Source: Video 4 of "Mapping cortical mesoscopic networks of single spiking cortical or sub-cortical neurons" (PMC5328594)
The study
The authors record spikes from single neurons in cortex or thalamus of head-fixed mice while imaging calcium over most of the dorsal cortex, and average the images around each spike to relate one neuron's firing to wide-scale cortical activity.

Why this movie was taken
It is one of three thalamic examples, here neuron #3. Cortical excitatory neurons express GCaMP (probably GCaMP6f; variant not stated for this movie). It is not a single live event: each frame averages the activity around 2036 spontaneous spikes (printed label), as percent change from the pre-spike baseline. Left: both hemispheres from above in false colour (no colour bar; warm presumably means higher), with a black strip at the midline. Green outline: region of interest in left barrel cortex; red outline: comparison area. Right: their traces, in matching colours. Time runs from -3.00 to 2.97 s, about 0.03 s per frame; spike at 0. No scale bar; the imaged window is about 9 x 9 mm. The label "iso0" may mean no isoflurane (unsure).

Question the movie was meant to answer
Does cortical calcium change around the time this thalamic neuron fires, and if so where, when and in which direction?

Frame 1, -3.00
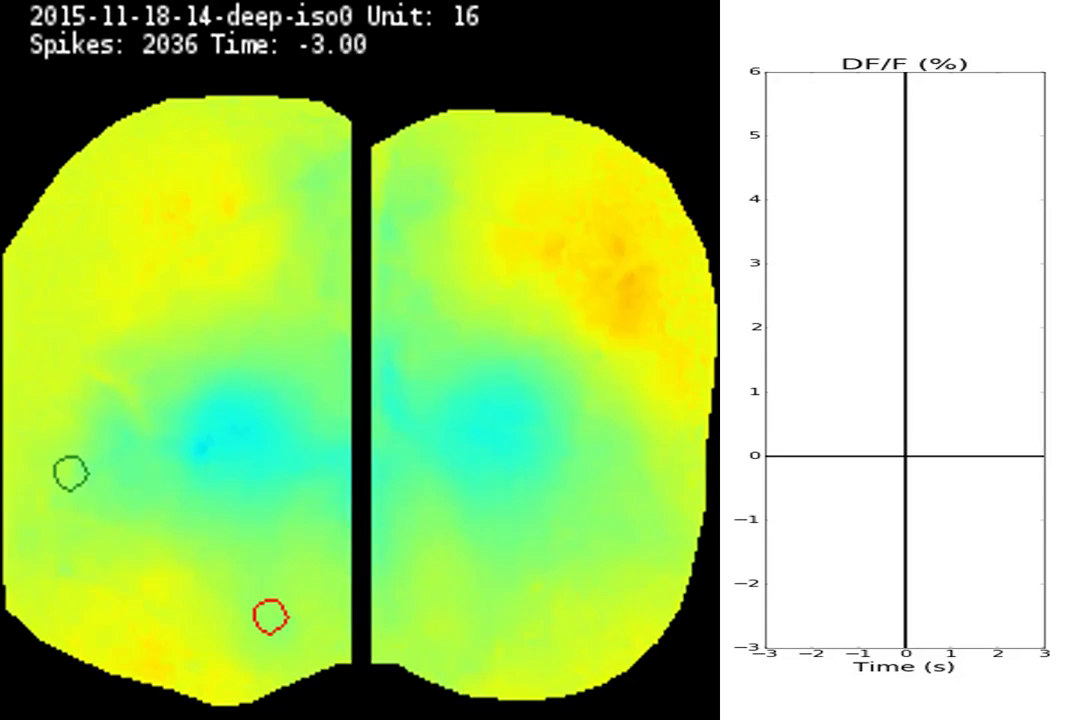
This movie examines the loop between thalamus and cortex. Thalamic relay neurons send glutamatergic axons to cortex, cortical excitatory cells project back, and the thalamic reticular nucleus inhibits the relay cells. Callosal axons and shared subcortical inputs help the two hemispheres fluctuate together. Here cortical excitatory neurons carry GCaMP, which brightens as calcium enters during activity, so each point reports a local population, dendrites and axons included, with a lag of tens to hundreds of milliseconds. One thalamic neuron is too weak to drive this whole sheet. Averaging around its 2036 spikes instead asks which cortical networks rise or fall with its firing, and whether they do so before or after it.

Three seconds before the spike, cortex sits in a weakly patterned state. Each point is scaled to its own pre-spike level, so a low patch is below its own average, not necessarily quieter than its neighbours. A nearly mirror-image pair of medial patches, probably limb somatosensory or parietal cortex, is furthest below its average at about -0.4%, while frontolateral cortex is near zero, slightly higher in the right hemisphere. The symmetry suggests shared slow fluctuations, although haemodynamic signals could contribute. Barrel cortex and the posterior medial comparison area both lie in between, and neither trace has begun. This frame alone therefore shows no spike-linked response, only the background against which one must be judged.

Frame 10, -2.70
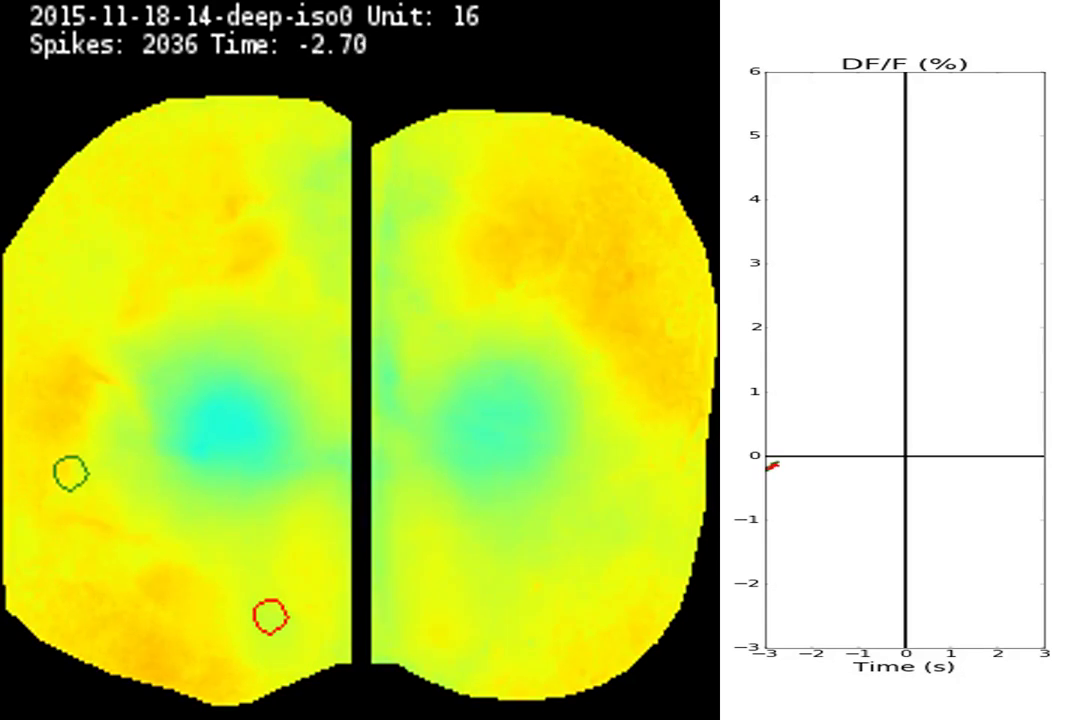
Cortical excitatory populations drift upward together, in a small, slow rise shared by both hemispheres rather than a response confined to one sensory area. Barrel cortex and the posterior medial comparison area climb almost in step, from about -0.2% to between -0.05 and -0.1%, so nothing yet singles out barrel cortex. After little net change at first, most of the rise comes in the second half of the interval. It is clear in left lateral cortex around and just anterior to the barrel region, in retrosplenial cortex, and more weakly in frontolateral and posterior cortex. The paired medial patches stay lowest, the right recovering more than the left.

Such breadth suits a common slow influence, perhaps fluctuating arousal or recurrent cortical activity, and callosal links could help spread it. Blood-volume changes could contribute, since thin, vessel-like streaks show in left lateral cortex. At 2.7 s before the spike, this is probably background fluctuation; a link to the thalamic neuron's firing remains unproven.

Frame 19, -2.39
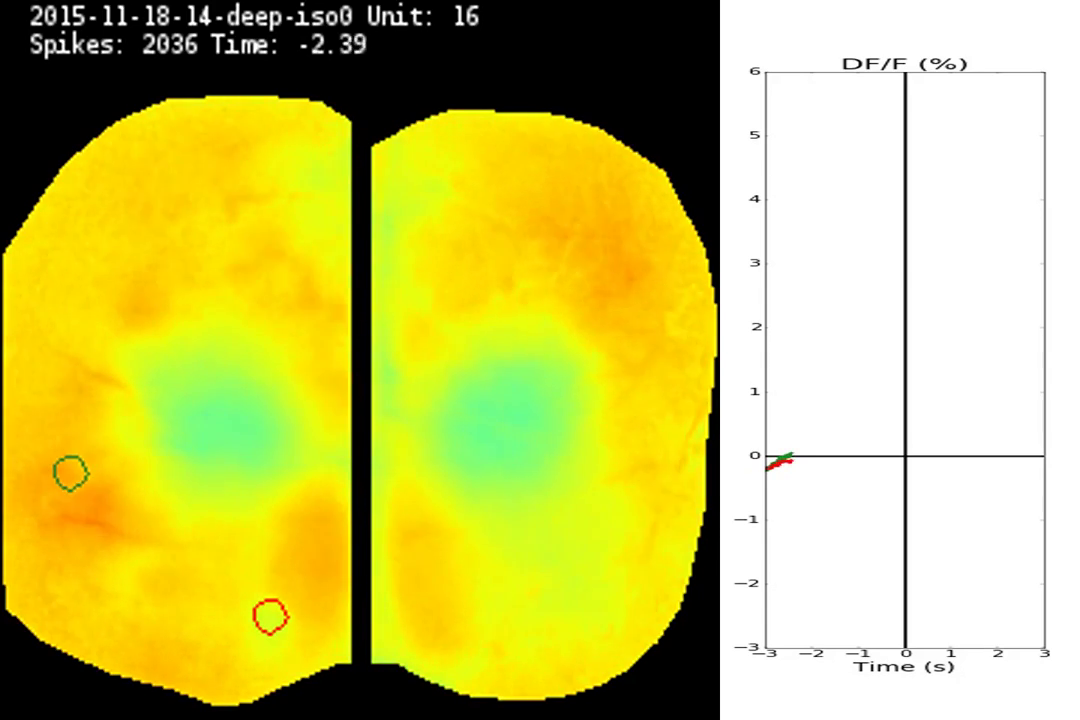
Cortical activity is still drifting upward in both hemispheres, but it is now dividing into regional networks. A mirror-image pair of elongated patches emerges beside the posterior midline, probably retrosplenial cortex, with the two sides climbing together. Their symmetry suggests linked populations, through callosal axons or shared thalamic input. The left medial somatosensory or parietal patch recovers until it nearly matches the right, so the earlier asymmetry was transient.

Left barrel cortex rises in parallel and by more than retrosplenial cortex, gaining steadily through the interval around the outlined region, with no equally strong focus in the right hemisphere. The barrel trace reaches just above zero while the posterior medial area levels off near -0.1%. Local recurrent excitation or whisker-related input could produce this, but streaks persist there, so blood volume may contribute. With a gap of only about 0.1% more than 2 s before the spike, a specific link to the thalamic neuron remains unproven.

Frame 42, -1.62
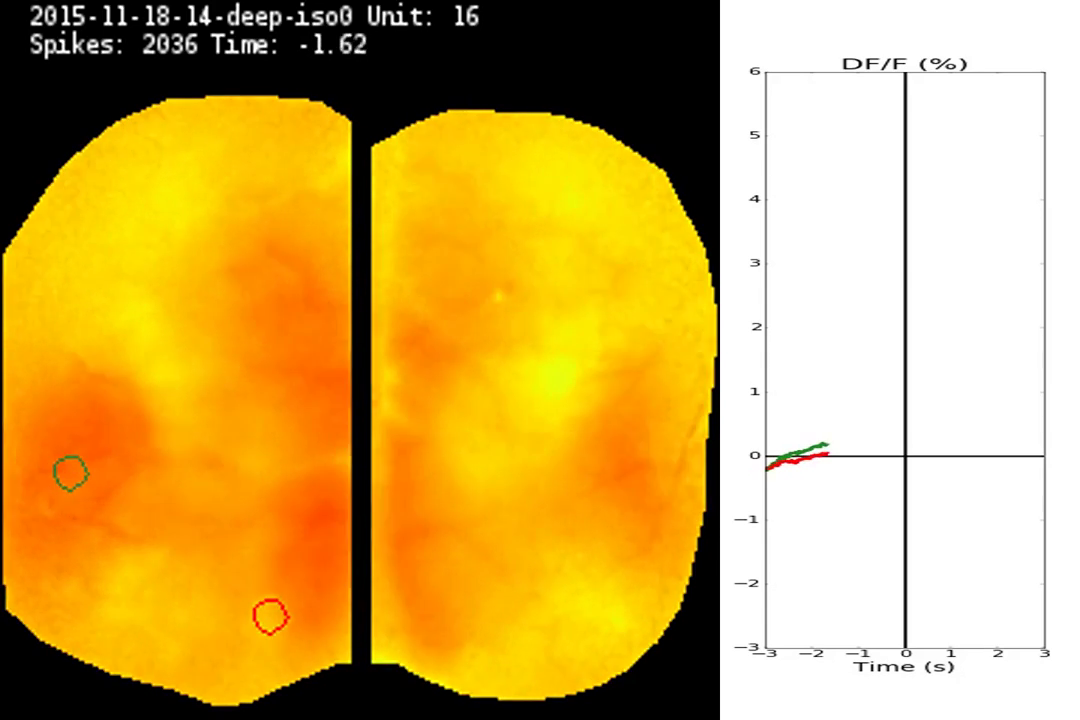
Cortex shifts from a diffuse rise to a more organised network centred on barrel and midline areas. Around -2.0 s, calcium begins to stand out in medial frontal cortex, probably cingulate and whisker-related motor cortex, more strongly on the left. The left barrel focus then strengthens and extends forward over the outlined region, and a weaker focus emerges in matching right lateral cortex from about -1.9 s. Retrosplenial cortex also strengthens, while right frontolateral cortex loses its early prominence, so this is not simply a uniform brightening.

The medial limb or parietal patches recover, the left first; the right keeps a shrinking low spot at its anterolateral edge. Barrel and whisker motor cortex are known to excite each other, and callosal axons could recruit the opposite barrel area, though shared thalamic or arousal input could do both. The barrel trace reaches about 0.2%, against nearly zero posteromedially. The left bias hints at a network linked to this neuron's firing, but slow blood-volume changes remain possible.

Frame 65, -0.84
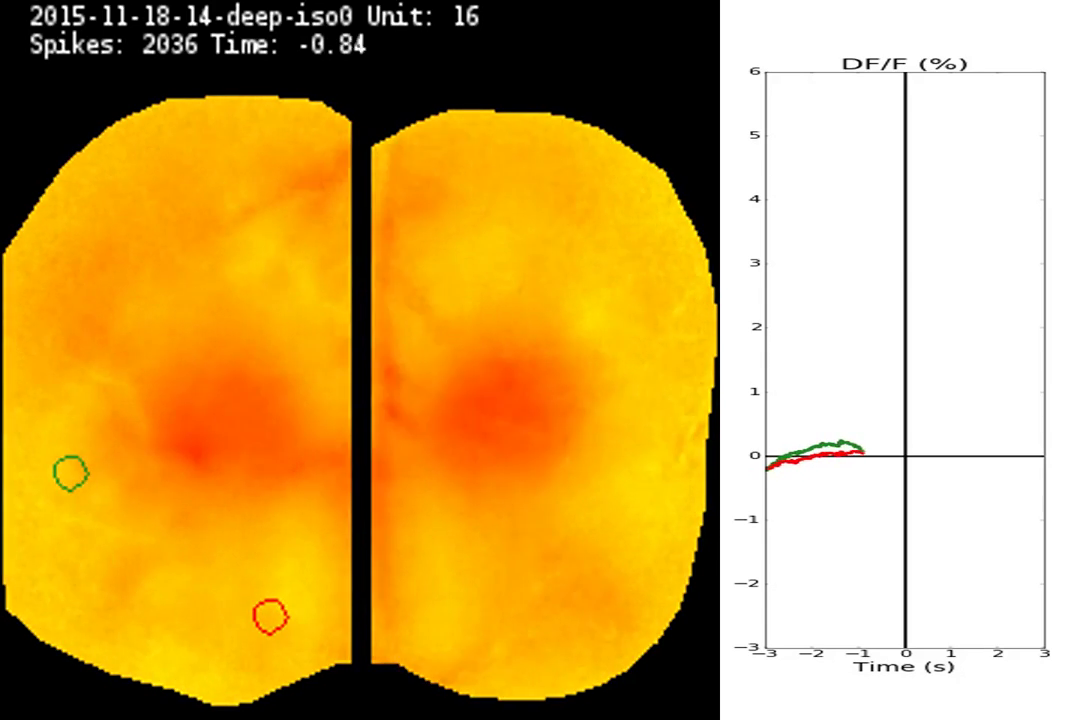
Medial limb somatosensory or parietal cortex overtakes the barrel network, in both hemispheres. Left barrel cortex holds a plateau just above 0.2% until about -1.3 s, then falls to about 0.06%, level with the posterior medial area. Right barrel, retrosplenial and medial frontal cortex fade too. The medial patches, lowest at the start, have been climbing since about -2.5 s; they now stand out because their rise continues, to about 0.25%, while their neighbours fall.

The left focus seems to shift medially out of barrel cortex, but the limb patch grows in its own place while barrel cortex fades. On the right too, the barrel focus fades before the medial patch stands out. This suggests separate populations with different timing, perhaps set by different thalamic inputs or by body movement, rather than one patch of activity travelling. Changes this slow do not distinguish neural calcium from blood volume, and the small, sharp spot on the left could be vascular. The symmetry weakens my earlier suggestion that left bias marks the neuron's network. Any spike-linked network may instead be bilateral, with cortex changing well before the spike.

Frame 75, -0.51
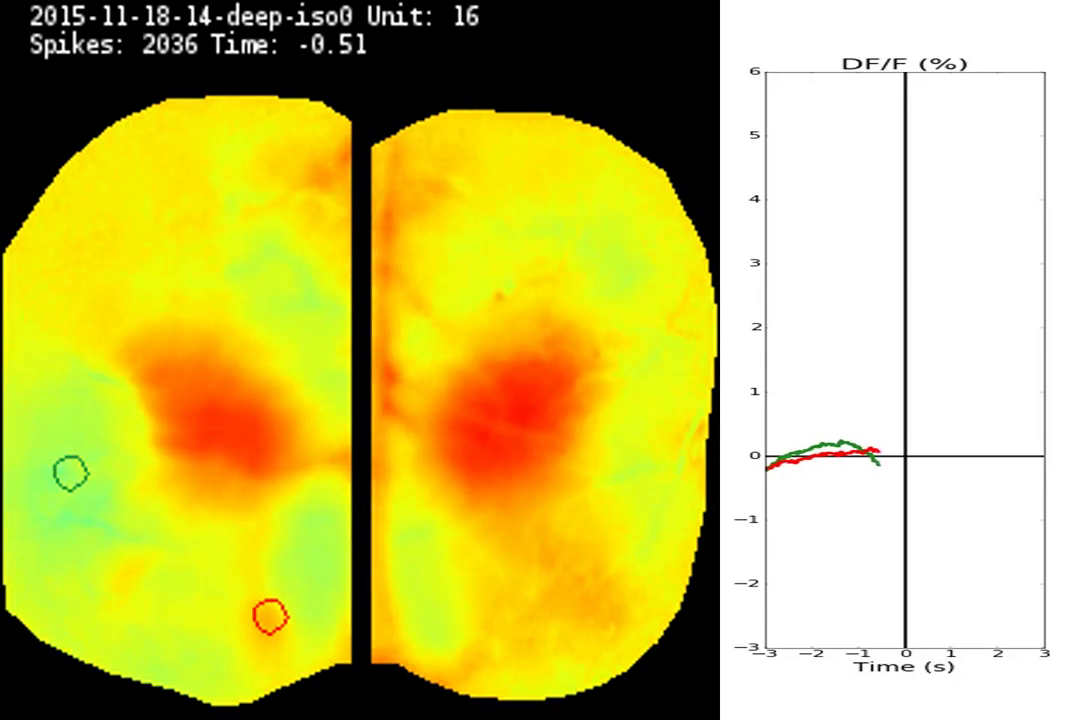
Cortical activity narrows onto the paired medial limb somatosensory or parietal areas as the barrel network falls quiet. The limb areas strengthen until about -0.6 s and extend anterolaterally, perhaps from hindlimb toward forelimb representation. By -0.51 s the left patch has shrunk at its edges, though its centre stays near 0.3%, while the right holds. Left barrel cortex falls steadily from about 0.06% to -0.2%, while the posterior medial area stays just below 0.1%, so the two now separate in the opposite order.

Retrosplenial cortex and part of medial frontal cortex drop in both hemispheres at about the same time, suggesting that linked populations disengage together. Lateral cortex drops more on the left, so the left bias I discounted partly returns. The sharp barrel-limb border argues against a uniform blood-volume change. Lost excitatory drive or local inhibition could lower barrel activity, with GCaMP lag making the true change earlier. Less cortical drive might hyperpolarise thalamic cells and prime rebound firing, but that is a guess.

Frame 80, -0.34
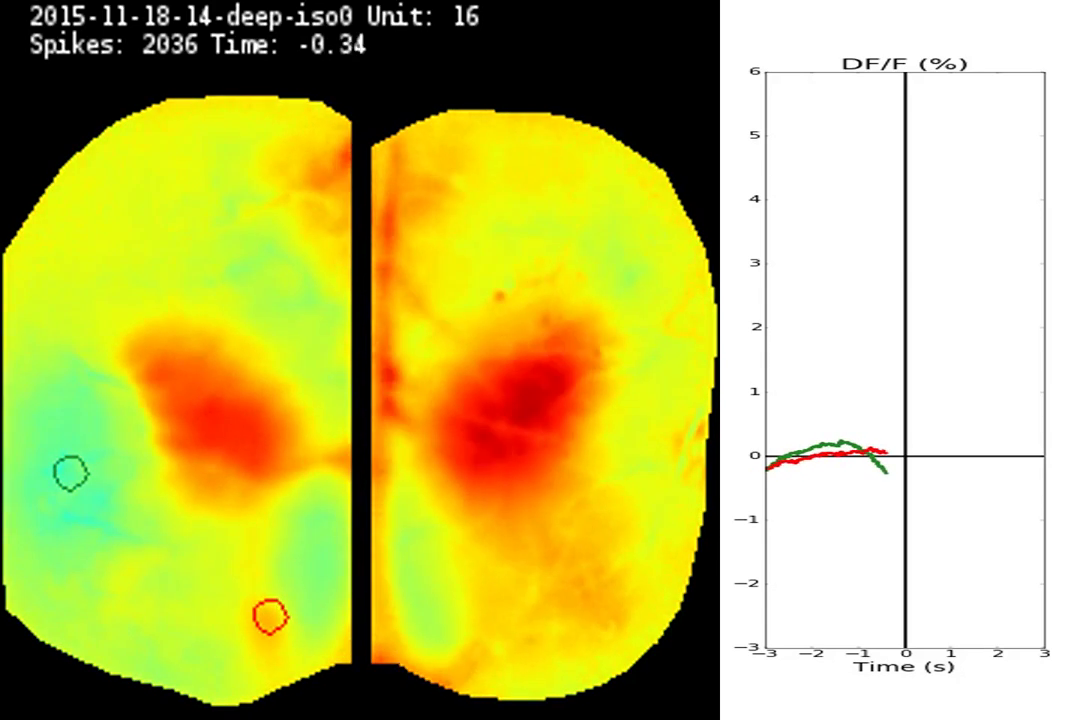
The cortical pattern polarises further as the spike nears: limb somatosensory or parietal populations stay active, increasingly on the right, while left barrel and retrosplenial cortex keep falling quiet. The right limb patch strengthens through the interval, mostly in its anterolateral part, perhaps the forelimb representation, which reaches about 0.4%. The left patch roughly holds its size and level, so the shrinkage I noted did not continue.

Left barrel cortex falls steadily from about -0.2% to -0.3%, and the low zone widens around it, while the posterior medial area stays near 0.06%. Right lateral cortex shows no comparable trough, and retrosplenial cortex, which drops until about -0.4 s, also falls more on the left. Medial frontal cortex close to the midline strengthens modestly, though the line along the right midline may be partly vascular.

Reduced thalamic or recurrent drive, or local inhibition, could explain the barrel decline. Its growing left bias makes a lateralised link to this neuron more plausible, but the movie cannot show which side leads.

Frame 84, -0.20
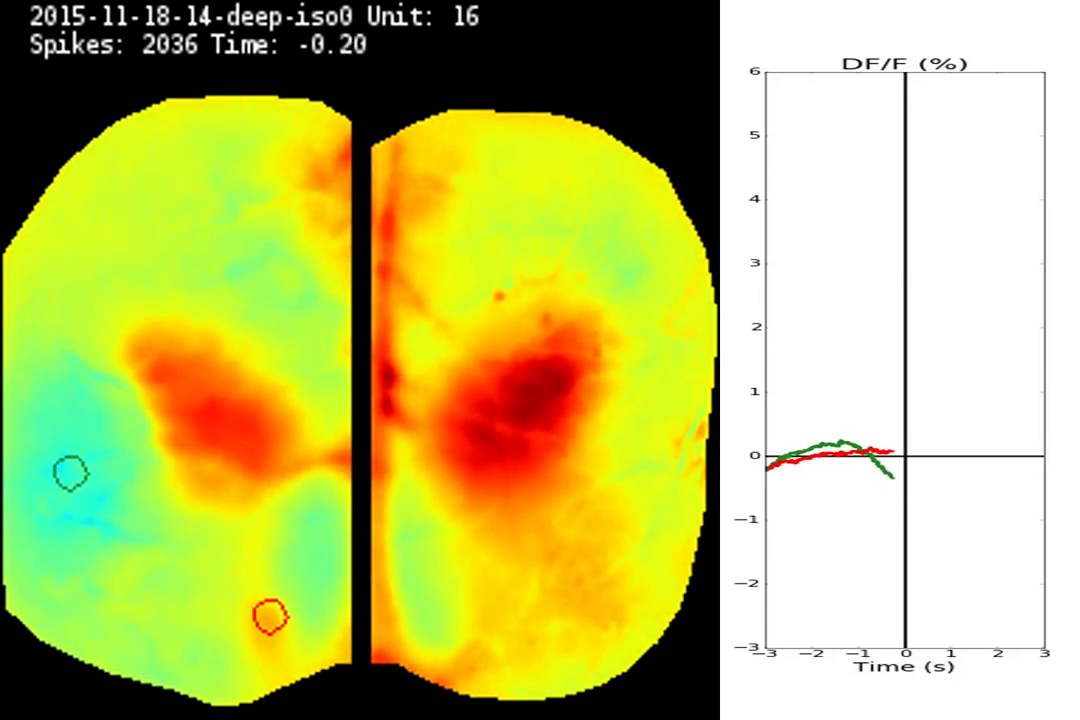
Left barrel cortex continues to lose activity as the spike approaches, while the limb network holds. Barrel calcium slips from about -0.3% to -0.4%, and the trough deepens most around and posterior to the outlined region. The posterior medial area stays just above zero and retrosplenial cortex levels off, so the decline is now more specific to barrel cortex.

The right limb patch gains slightly, mainly in its anterolateral part, while the left holds near 0.3%. Frontolateral cortex dips slightly in both hemispheres. Medial frontal cortex shows little further change; small spots beside the right midline intensify, but their sharpness suggests vessels.

Sustained withdrawal of excitation, or inhibition fed by the active limb areas, could keep barrel cortex falling. The spike at zero cannot have caused a decline that precedes it, but earlier spikes of the same neuron might contribute, because spontaneous thalamic spikes often cluster.

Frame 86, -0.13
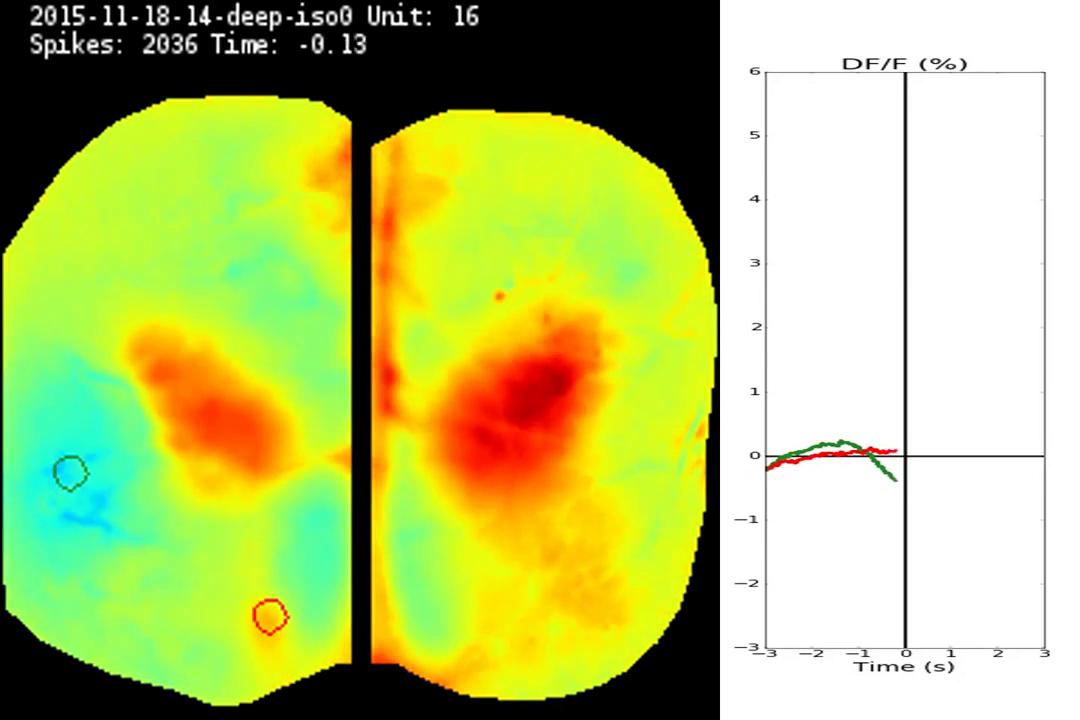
Cortical activity now begins to ebb across both hemispheres, adding a shared decline to the local loss in left barrel cortex. The limb network starts to wane: the left patch weakens and narrows, while the right keeps its anterolateral core but fades around it. Medial frontal cortex and the strip beside the midline also dim, and retrosplenial cortex resumes its drop, so its levelling off was only a pause. The turn falls at about -0.2 s.

Barrel calcium falls only from about -0.4% to -0.45%, still deepest around and posterior to the outlined region, where sharp branching streaks suggest a vascular contribution. The posterior medial area stays just above zero, so the ebb is not uniform.

Falling arousal or less shared thalamic drive could lower so many areas together. Limb and barrel cortex now decline in parallel, which gives no support to my idea that limb activity suppresses barrel cortex, although GCaMP's slow decay blurs the timing. All of this still precedes the spike at zero.

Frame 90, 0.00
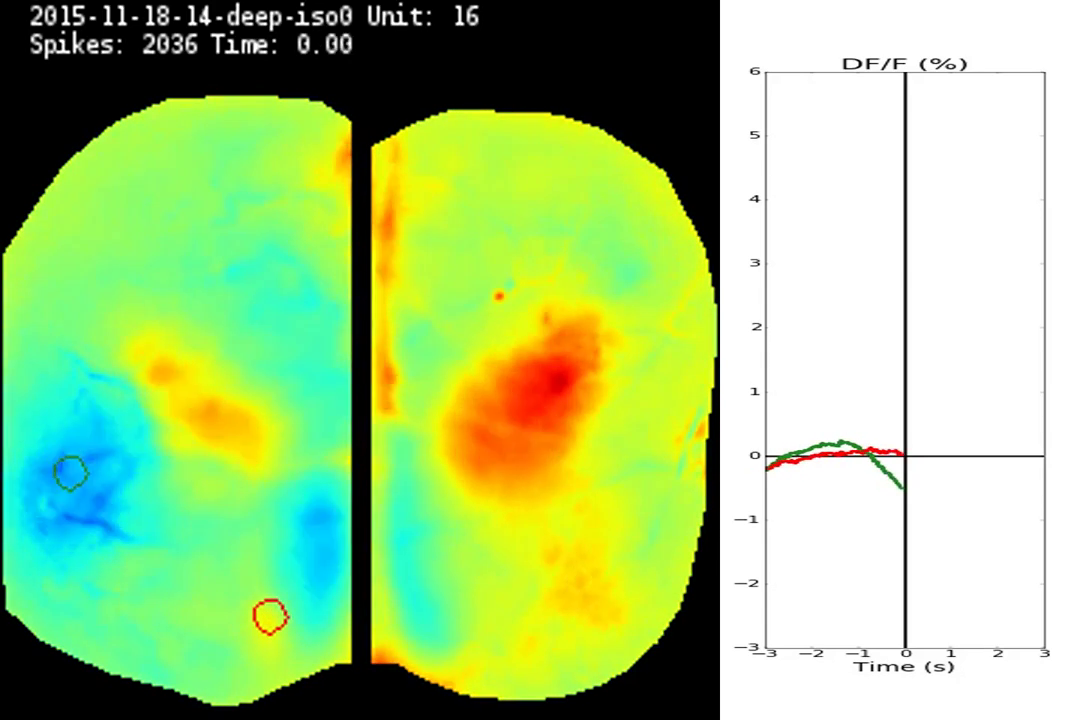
The thalamic neuron fires in the middle of a rapid, widespread loss of cortical activity. Since about -0.2 s the left hemisphere has fallen roughly three times faster than before, and the right has turned from nearly steady to falling. Left limb cortex drops most, from about 0.3% to below 0.1%, and retrosplenial cortex follows, to about -0.5% on the left and less on the right. The right limb patch keeps a smaller anterolateral core, and the posterior medial area slips just below zero, so it no longer escapes the ebb. Barrel calcium continues from about -0.45% to -0.53%, only modestly steeper, because its decline began about a second earlier.

Many areas fall fastest close to the spike. This neuron's spike is unlikely to have caused a drop already under way, and GCaMP decays slowly, so the loss of firing probably began earlier still. Withdrawal of shared excitatory drive could silence these linked areas, with the thalamic neuron firing as part of the same transition. Rebound from inhibition remains a guess, since its membrane potential is unseen.

